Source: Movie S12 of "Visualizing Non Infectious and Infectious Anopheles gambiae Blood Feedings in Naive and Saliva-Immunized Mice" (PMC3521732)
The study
The authors film Anopheles gambiae mosquitoes biting the back skin of living, anaesthetised mice, and compare probing and blood feeding between infected and uninfected mosquitoes and between naive mice and mice immunized against mosquito saliva.

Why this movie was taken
It belongs to the comparison of naive and immunized mice. This mouse was immunized against saliva (by bites, injected anti-saliva antibodies or both; which is not stated). Mosquitoes used on immunized mice were uninfected and 8 days old. A flap of shaved back skin, still attached on one side, lies on a slide and is viewed with an inverted microscope and a colour video camera. There is no stain or fluorescent marker; blood gives the red colour. Single panel, with a blood vessel in view. The caption places the clip around the withdrawal of the mouthparts; whether earlier feeding is included is unsure. No clock or scale bar is visible, and frame interval and scale are not given.

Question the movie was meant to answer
In a saliva-immunized mouse, what happens in and around the bitten blood vessel, and does its appearance change over time?

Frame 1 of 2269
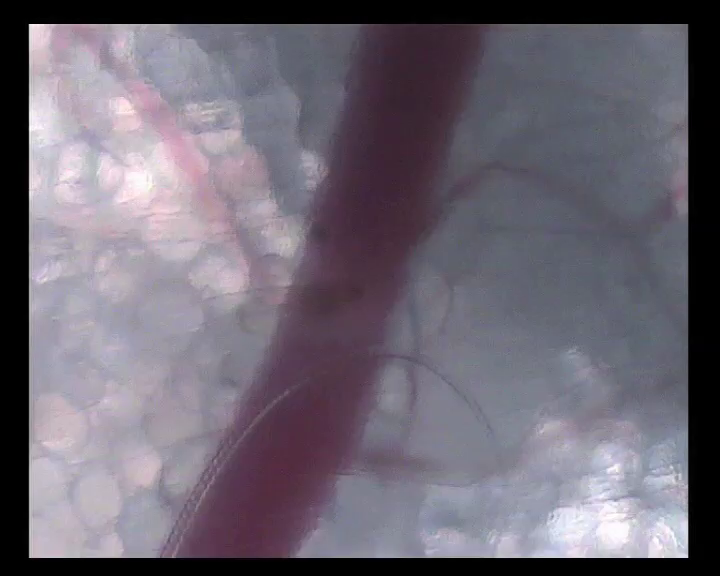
The tissue is the underside of living mouse skin, where a broad blood-filled vessel, probably a venule or small vein, runs through loose connective tissue and clusters of rounded fat cells. Haemoglobin in packed red cells absorbs the transmitted light, so the vessel's dark column reports blood content, while finer, paler branches join or pass beside it and supply the fat and dermis.

A feeding mosquito threads its flexible fascicle through this tissue, injects saliva and draws blood from a vessel lumen or from a pool of leaked blood. In other work, Anopheles saliva limits clotting, platelet aggregation and vasoconstriction [PMC3091715]. Anti-saliva antibodies could block those proteins and, with mast cells or complement, might alter vessel tone, leakage or clotting.

The mosquito's fascicle is probably already at the vessel: a blurred brownish smear enters over its fat-side wall and ends in a small dark spot above the lumen, and mouthparts look brown in the study's other recordings. I cannot tell whether its tip is inside the lumen. The vessel is densely filled, without a clear constriction or broad haemorrhage; a reddish smear beside its lower flank could be a side branch or a little escaped blood. The thin banded arc lower down is more like a hair. One frame cannot show flow.

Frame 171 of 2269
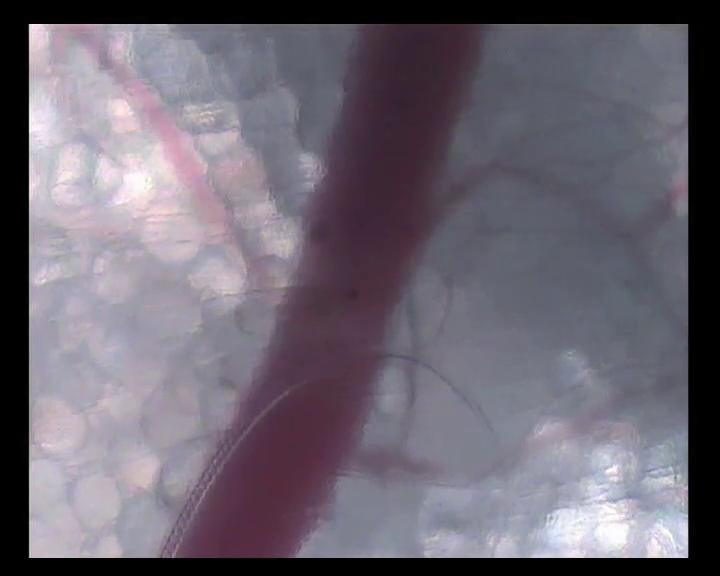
The bitten region holds steady over this interval apart from a brief regular twitch: about every 44 frames the whole flap jumps a few hundredths of the vessel's width and returns. So even a rhythm in the flap of a living mouse is most likely breathing. The main vessel keeps its calibre and stays packed with red cells along its visible length, so there is no sign of spasm, collapse or emptying. The reddish patch beside its lower flank neither spreads nor clears, which fits a side branch or blood that escaped earlier better than active bleeding.

The probable fascicle keeps its place, its dark end riding with the tissue, so it is resting in or on the vessel rather than sweeping around as a probing mouthpart does. That would fit feeding or a pause, which a blurred tip cannot separate. The separate arc lower on the vessel shows a fine banded texture along its thicker part, so it is more likely a loose mouse hair.

No withdrawal is visible. The unchanged filling does not tell us whether the blood is moving: flowing, sluggish and stagnant red cells could all look equally dark here.

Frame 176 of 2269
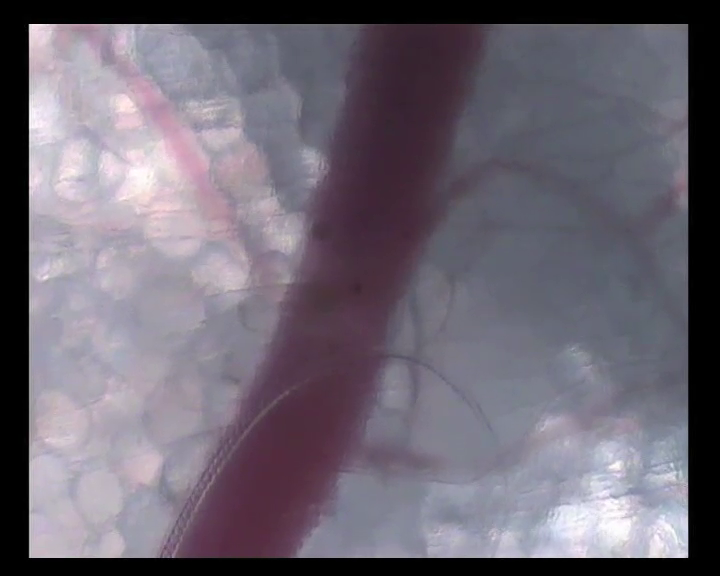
The skin flap shifts slightly as a unit while the vessel stays full. The main vessel, its arching side branch and the neighbouring fat lobules all move together by about a twentieth of the vessel's width, while the curved arc stays nearly in place. The arc therefore isn't anchored in the moving tissue, which strengthens the reading that it is a loose hair, probably lying between the flap and the slide.

The displacement arrives when the next of the regular twitches is due, so a breath of the living mouse explains it better than a tug from the mosquito or a nudge of the stage. The dark end of the probable fascicle shifts along with the vessel and does not slide over it, so the mouthpart is held by the tissue and is not being pulled out.

The vessel shows no narrowing, emptying or new leakage, and the reddish patch beside it travels with the tissue without spreading. No antibody-related vascular response is evident, and blood flow remains unresolved.

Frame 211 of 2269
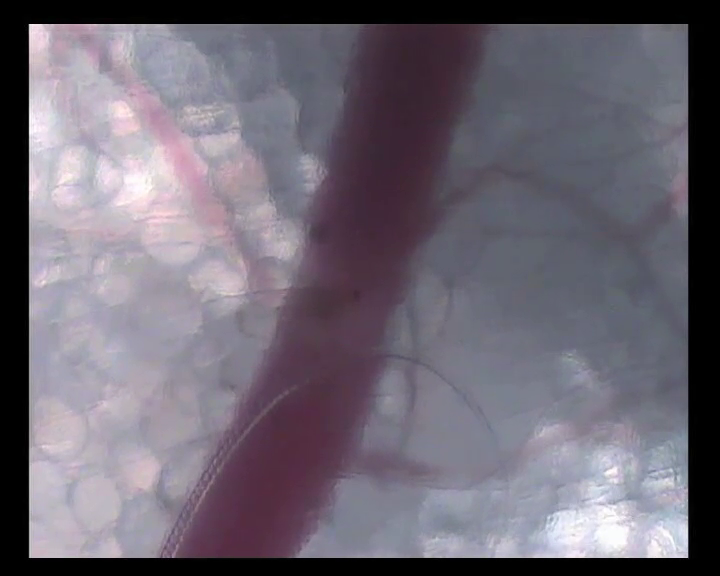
The skin flap springs back from the last twitch and then rests, while the vessel itself does not visibly respond. The main vessel, its arching side branch and the fat lobules return within a few frames to about where they were before, then creep only slightly further. A fast push with a fast recoil and a long rest between is what a breath under anaesthesia would do to an attached flap. The curved arc again hardly moves, so it still looks like a loose hair.

The probable fascicle's dark end returns with the vessel and keeps its place over the lumen, so there is no sign of probing or pulling by the mosquito.

The main vessel keeps its width and its dense red-cell column. A slightly paler stretch midway along it moves with the surrounding tissue instead of travelling along the lumen, so it is probably overlying tissue or a thinner blood layer, not a passing gap in the blood. The reddish patch beside the vessel has not spread. I see no sign of constriction, fresh leakage or withdrawal, and flow remains unresolved.

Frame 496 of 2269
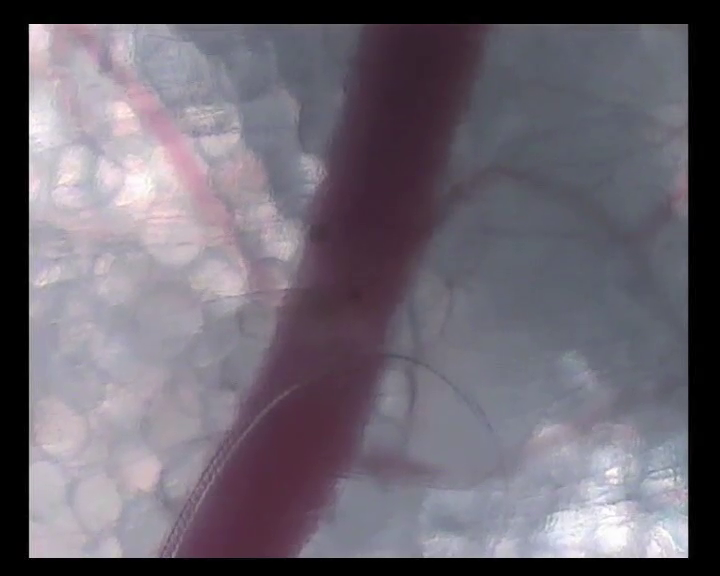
The bitten vessel stays open and filled while the mouse goes on breathing: seven more of the regular twitches cross the flap. Between them the fat lobules, side branches and main vessel also drift slowly by a few hundredths of the vessel's width and come most of the way back, so settling or a change in the mouse's posture explains the drift better than sustained pulling by a mosquito.

The paler middle stretch of the main vessel varies only slightly, and together with the sharpness of the small dark spot over it, so a focus or compression change is the likelier cause and I would not call it refilling.

The reddish patch beside the vessel stays a tapering spindle without spreading, which argues against active bleeding. The probable fascicle's dark end follows the drifting tissue and neither advances nor withdraws. No constriction or clot is visible, so an antibody-driven response remains undemonstrated and flow unresolved.

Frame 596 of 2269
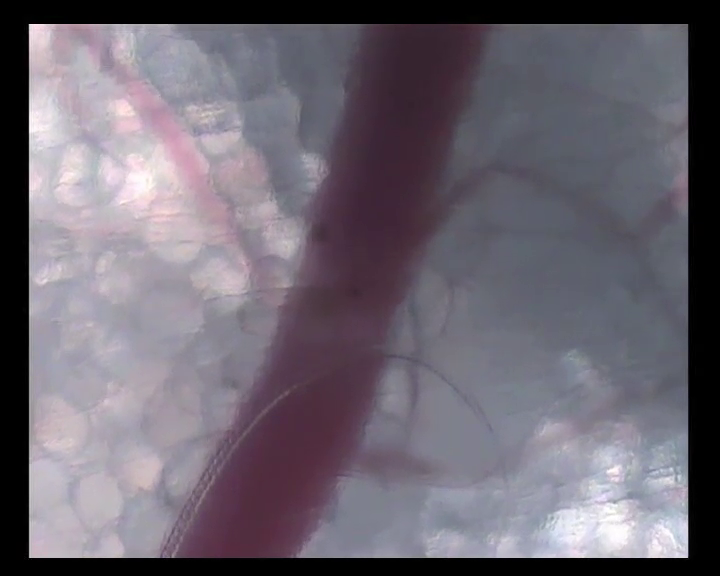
The main vessel does not visibly respond over this interval. It stays wide and packed with red cells, and its walls neither pinch inward nor balloon. The paler middle stretch is still there and has not kept darkening, and the dark specks on the vessel look sharper again, which favours a small focus or compression change.

The small vessel running through the fat also keeps its blood-filled course. Its darker spot fades and returns at the same place rather than travelling along the lumen, so it does not report a passing clump of red cells. The flap keeps making its brief, regularly spaced twitches, which fit breathing in the living mouse better than pulling by the mosquito or handling.

The reddish spindle beside the main vessel has not spread, so there is still no sign of active bleeding. The probable fascicle holds its place over the vessel, and flow remains unresolved.

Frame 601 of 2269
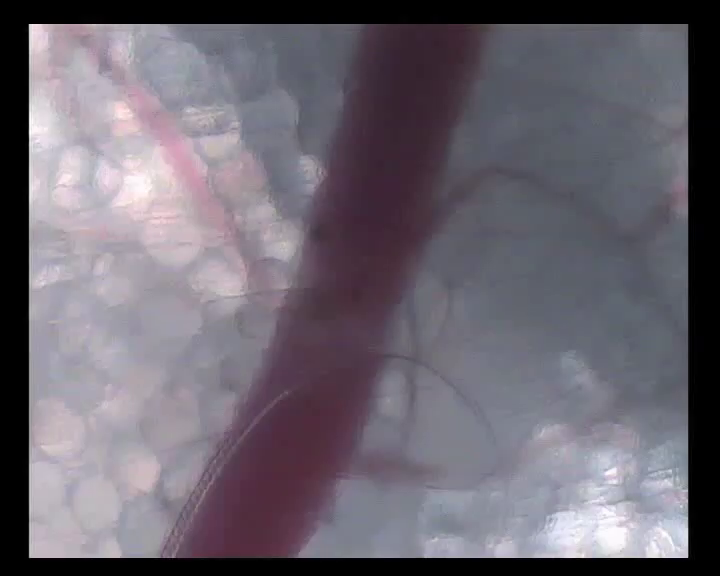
The bitten vessel and its neighbours show no clear physiological response over these few frames. The main vessel keeps its width and dense red-cell column, and the reddish spindle beside it neither lengthens nor spreads, so there is still no sign of spasm, emptying or fresh bleeding.

The small vessel in the fat looks slightly crisper and narrower at its edges, but the neighbouring fat cells and the fine looping vessels across the main vessel sharpen too. A shared change in sharpness points to focus or compression rather than smooth muscle constricting one vessel. The small vessel stays blood-filled and continuous, with no gap or clump travelling along it.

So brief a steady stretch cannot exclude a slower antibody-related change in tone or leakage. The arc still looks like a loose hair, no mouthpart withdrawal is visible, and flow remains unresolved.

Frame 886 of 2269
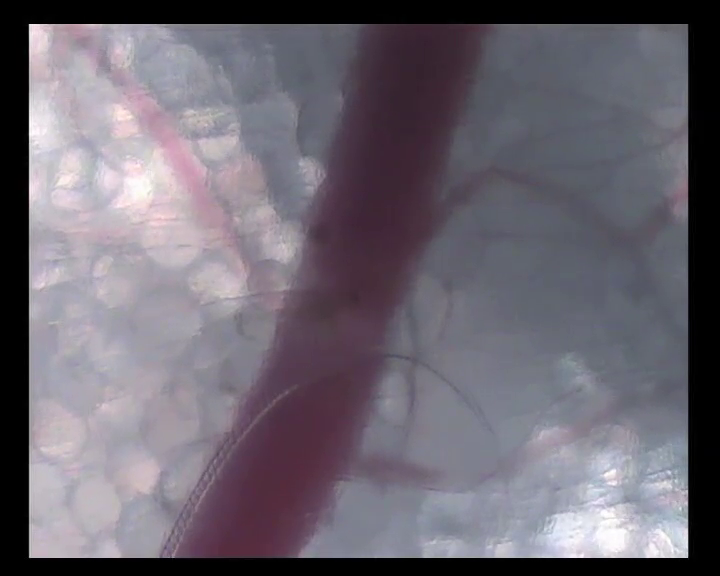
The bitten vessel still shows no response, but its side supply is easier to read. The main vessel keeps its width and its dense red-cell column, and the small vessel in the fat stays continuous and filled, so neither spasm nor emptying has developed over this longer stretch.

Beside the main vessel, the reddish spindle tapers into a thin line that seems to continue into a reddish vessel crossing the opposite fat lobule. That continuity favours a side branch, widest where it meets or passes the main vessel, over leaked blood, which would more likely form a diffuse pool in loose connective tissue. Fine branches off the arching vessel also stand out more clearly. Newly refilled branches could look this way, but the hair and the specks over the vessel sharpen too, so clearer imaging explains it better than increased perfusion.

No mouthpart withdrawal or fresh bleeding is visible, and flow remains unresolved.

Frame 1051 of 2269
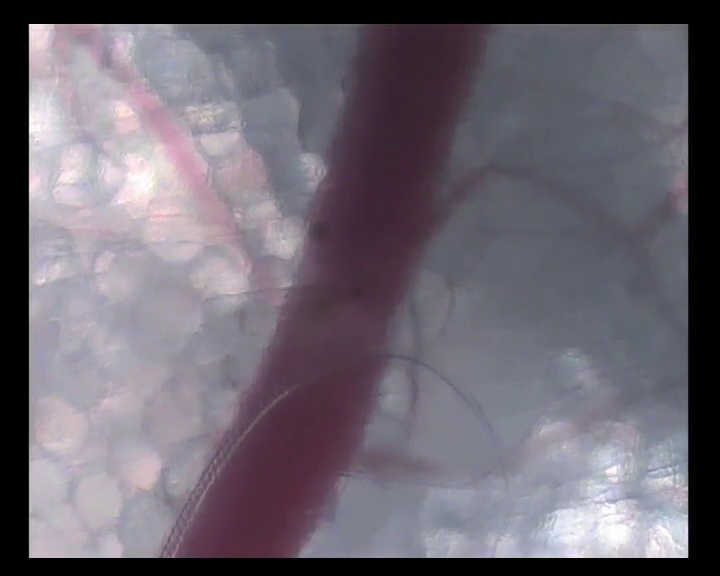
The bitten vessel again shows no clear response. The main vessel keeps its calibre and dense red-cell filling, and the small vessel in the fat stays blood-filled and continuous, its darker spot fixed in place rather than carried along. Smooth-muscle constriction would narrow a lumen, and leakage would redden the surrounding tissue; neither has developed.

The spindle beside the main vessel has not spread, although the thin line beyond it and the reddish vessel over the opposite fat lobule are now fainter. A branch losing red cells could fade this way, but fine loops nearby stand out as well as before or better, so a slight change of focal depth is more likely. The hair's tip also now reaches close to that line, so the continuity I used to favour a side branch is less secure; old, stationary leaked blood remains possible.

The probable fascicle still lies over the vessel with its dark end in the same place, so the mouthparts have not been withdrawn. Stable filling fits preserved vessel tone, but still cannot distinguish flowing from stagnant blood or reveal antibody activity.

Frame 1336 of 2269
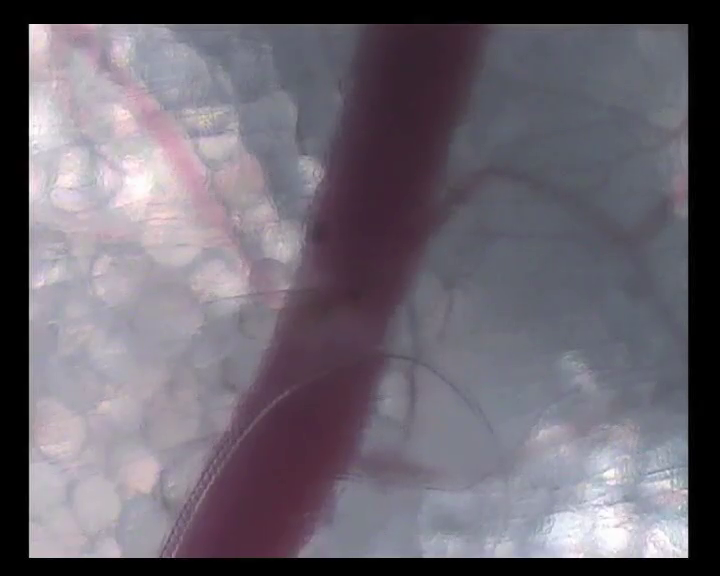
The vessels show no visible response over this interval. The main vessel keeps its width and dense red-cell column, its arching branch stays filled, and the small vessel in the fat remains continuous with its darker spot in the same place. The reddish spindle keeps its tapering outline and the tissue around it does not redden, so whether it is a side branch or old leaked blood, it is not being fed by visible bleeding.

This longer stable stretch argues against a marked constriction or a growing haemorrhage here, but subtle plasma leakage would carry no haemoglobin and could go unseen. Antibodies may be binding saliva without changing anything visible, or little saliva may have reached this vessel.

The probable fascicle keeps still over the vessel apart from riding the regular breathing twitches, as a mouthpart would while feeding or at rest. Calling this vessel bitten still rests partly on the movie's stated purpose, because a puncture of its wall cannot be seen. Flow also remains unresolved.

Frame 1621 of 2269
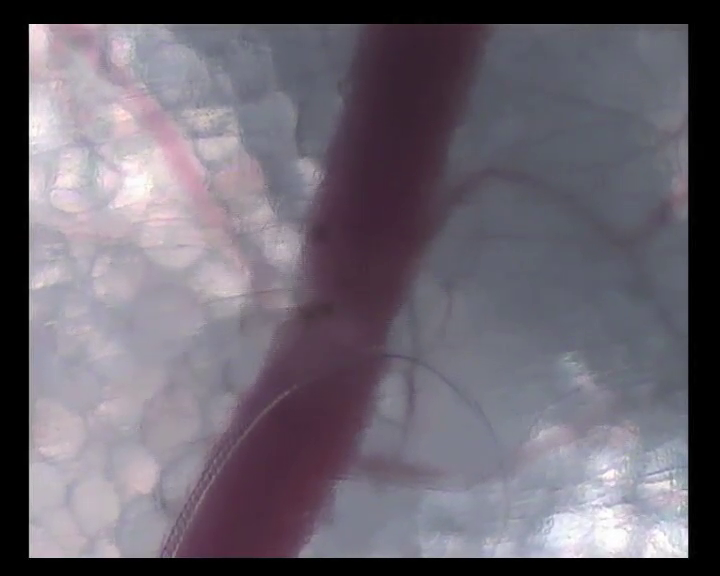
The mosquito now moves its mouthparts at the main vessel: late in the interval the probable fascicle pulls back and then starts forward again. From about frame 1593 to 1613 its brownish dark end leaves its long-held place over the lumen and retreats to the fat-side wall, over a third to half of the vessel's width, and by frame 1621 it has begun to reach out again. The fat beside its entry is drawn back with it and then carried toward the vessel, while the rest of the flap moves far less. Friction from stylets sliding through tissue would drag it this way; breathing or whole-flap drift would not.

This makes a mouthpart much likelier than a speck or a stray fibre. The thin dark line that runs in from the fat keeps its length during the retreat, so it is probably a tissue fold or fibre beside the track rather than the moving fascicle.

The fat-side wall is stepped where the end now lies, but the vessel stays filled on both sides and no blood spreads into the tissue. The step is too local and abrupt to suggest general constriction. Whether the tip left the lumen is not resolved, nor is flow.

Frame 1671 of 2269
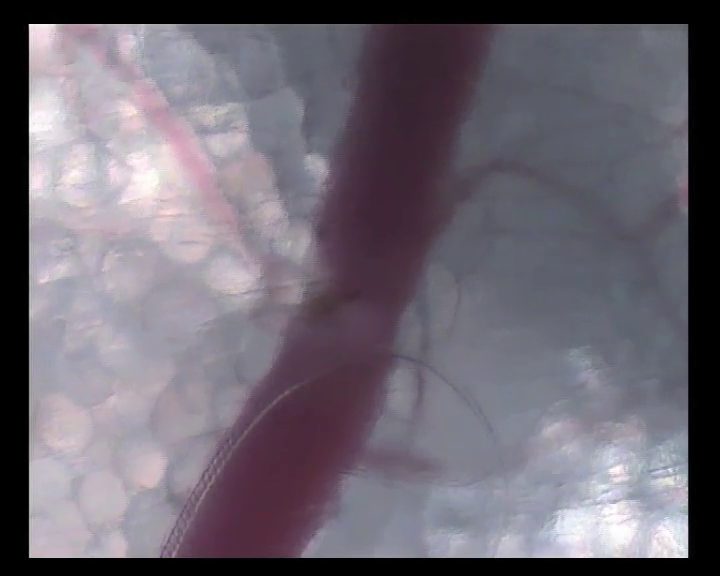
The probable fascicle is pushed back into place over the main vessel. By about frame 1640 its brownish dark end has regained most of the reach it lost, and it then holds still. The fat beside its entry is carried about a tenth of the vessel's width toward the vessel from its retracted position and stays there, beyond where it lay before the mouthparts moved. A retreat followed by a renewed thrust is what a mosquito repositioning its stylets would produce, so this is not yet a withdrawal.

The fat-side wall is drawn in beside it and the red-cell column narrows there by nearly a tenth, while staying full on both sides. Such a one-sided dent, formed during the thrust, fits mechanical pressure or traction better than smooth-muscle constriction, which would probably squeeze the vessel more evenly.

In the last few frames the whole flap starts to slide, carrying vessel, fat and fascicle together, so that final displacement is not an extra advance of the mouthpart. The small vessel in the fat shifts with its neighbours and stays filled. No new blood appears in the tissue, and neither puncture of the lumen nor flow can be confirmed.

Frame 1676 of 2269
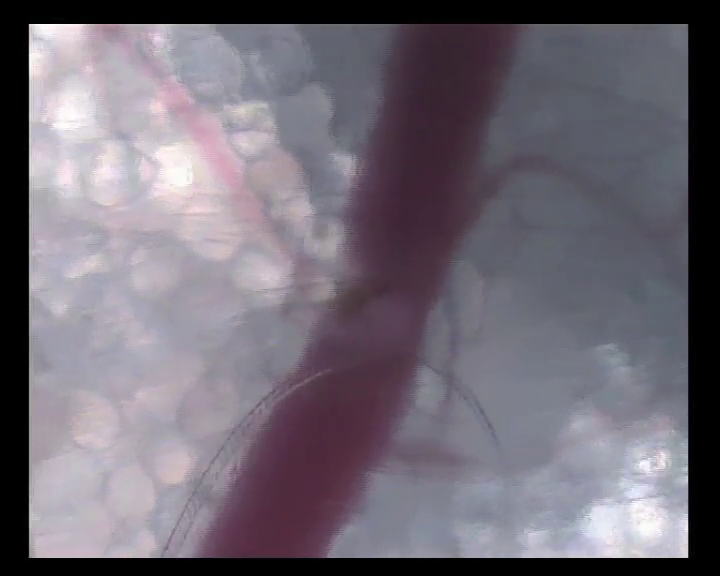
The whole skin flap slides abruptly, away from the fat-rich side and by nearly a third of the vessel's width, and carries its vessels along without visibly changing them. Main vessel, arching branch, spindle, small vessel and distant fat lobules all move by a similar amount, so this is bulk movement rather than local stretching. The arc stays nearly in place, again fitting a loose hair lying outside the tissue.

The slide comes when the next regular breath is due, but is many times larger than the earlier ones, so a deep gasp or a body twitch of the mouse is the likeliest cause. A shove from the mosquito or handling remains possible.

The probable fascicle's dark end travels with the vessel wall, with no clear extra advance, so it is held by the tissue during the slide. Withdrawal along its track should drag tissue toward the fat, the opposite direction.

The dented middle stretch persists, with the vessel filled on either side and no blood spreading around it. Neither vasomotor change nor new bleeding is evident, and flow remains unresolved.

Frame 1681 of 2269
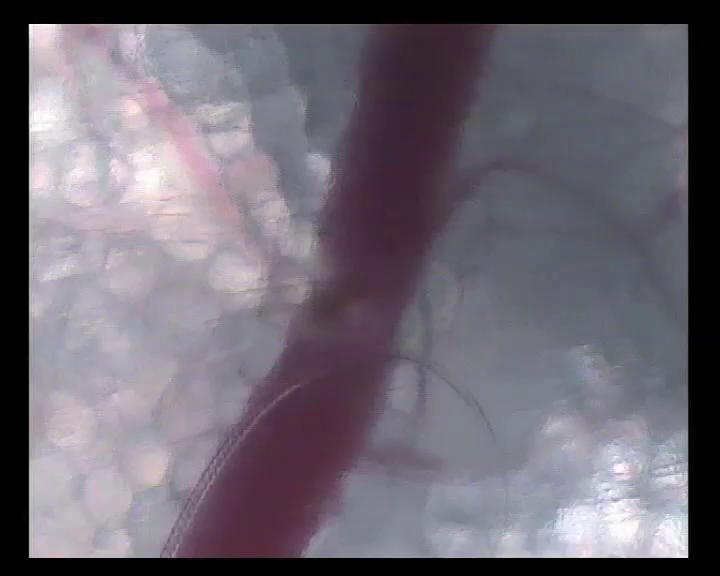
The skin flap swings back toward the fat-rich side, reversing the slide in my last note, and its vessels again ride along without a visible response. The main vessel, arching branch, spindle and fat lobules shift together by similar amounts, while the hair stays largely in place. A push and return within a few frames fits a breath or twitch of the mouse, though a mosquito pushing and then pulling could do the same. This direction is what traction from withdrawal should produce, but one bulk movement does not establish it.

The probable fascicle's dark end moves back with the wall and becomes fainter. It could be sliding out of the focal plane or starting to retract, but nearby detail softens too, so motion or focus blur may explain it.

The dented stretch keeps its width and the lumen stays filled on both sides. The reddish vessel appearing at the far margin was carried into view, not newly bled. Flow remains unresolved.

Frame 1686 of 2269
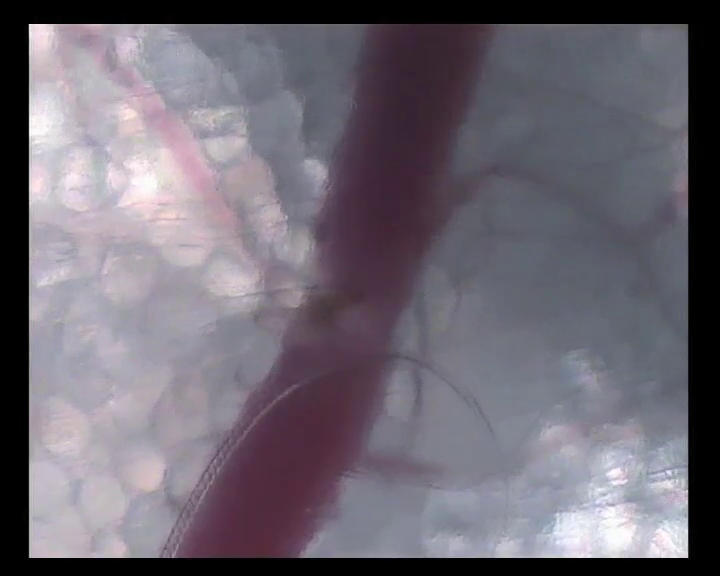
The skin flap eases a little farther toward the fat-rich side and slows, while its vessels keep their calibre and filling. The main vessel, arching branch, spindle and small vessel in the fat again shift by similar amounts and the hair stays put, so the tissue is probably completing its return from the earlier slide, whether that began with a breath, a twitch or the mosquito.

As the motion slows, fat-cell borders and fine branches sharpen, and the probable fascicle's brownish end reappears at the vessel wall, beside the thin dark line from the fat. Its fading in my last note was therefore mostly blur, not evidence of retraction. It still moves with the tissue, so it may be lodged there.

The pale, indented middle stretch persists beside it, with dense red cells on either side and no spreading blood. A local mechanical disturbance still explains this better than vasoconstriction; withdrawal and flow remain unresolved.

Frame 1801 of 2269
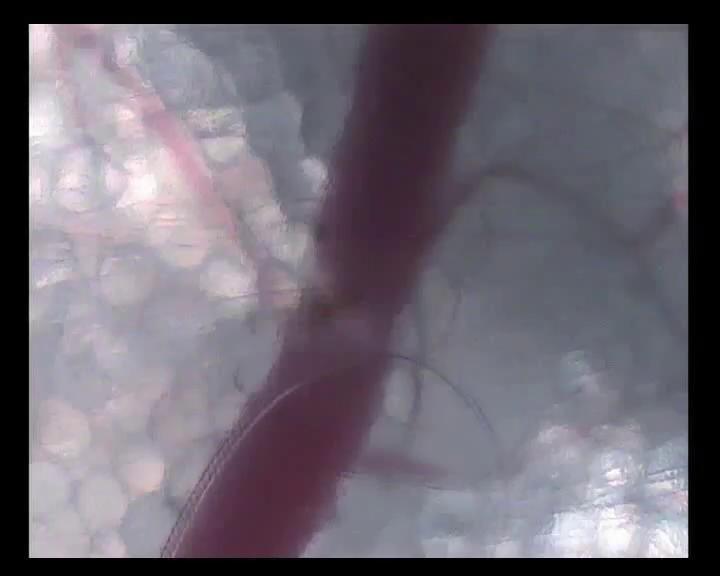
The mouse seems to pause its breathing after the big movement: no twitch crosses the flap for almost this whole interval, where two were due. A pause after one outsized breath or gasp is a common pattern, so this supports the mouse rather than the mosquito as the source of the slide.

At the bite site a small pale patch begins to show in the lumen beside the probable fascicle's end. The blood column there lightens slightly, while the vessel above and below keeps its density, so brightness or focus of the whole scene is not the cause. Fewer red cells in the light path could mean pressure from the mouthpart, fat or connective tissue pushed over the lumen, or an early platelet plug; it is too faint to choose.

The dent in the fat-side wall persists without extending along the vessel, still favouring local mechanical deformation over vasoconstriction. Its margin looks different in the final frame, but detail softens throughout that frame, so I would not read a return of red cells from it. The fascicle's end holds its place, no blood spreads outside the vessel, and flow remains unresolved.

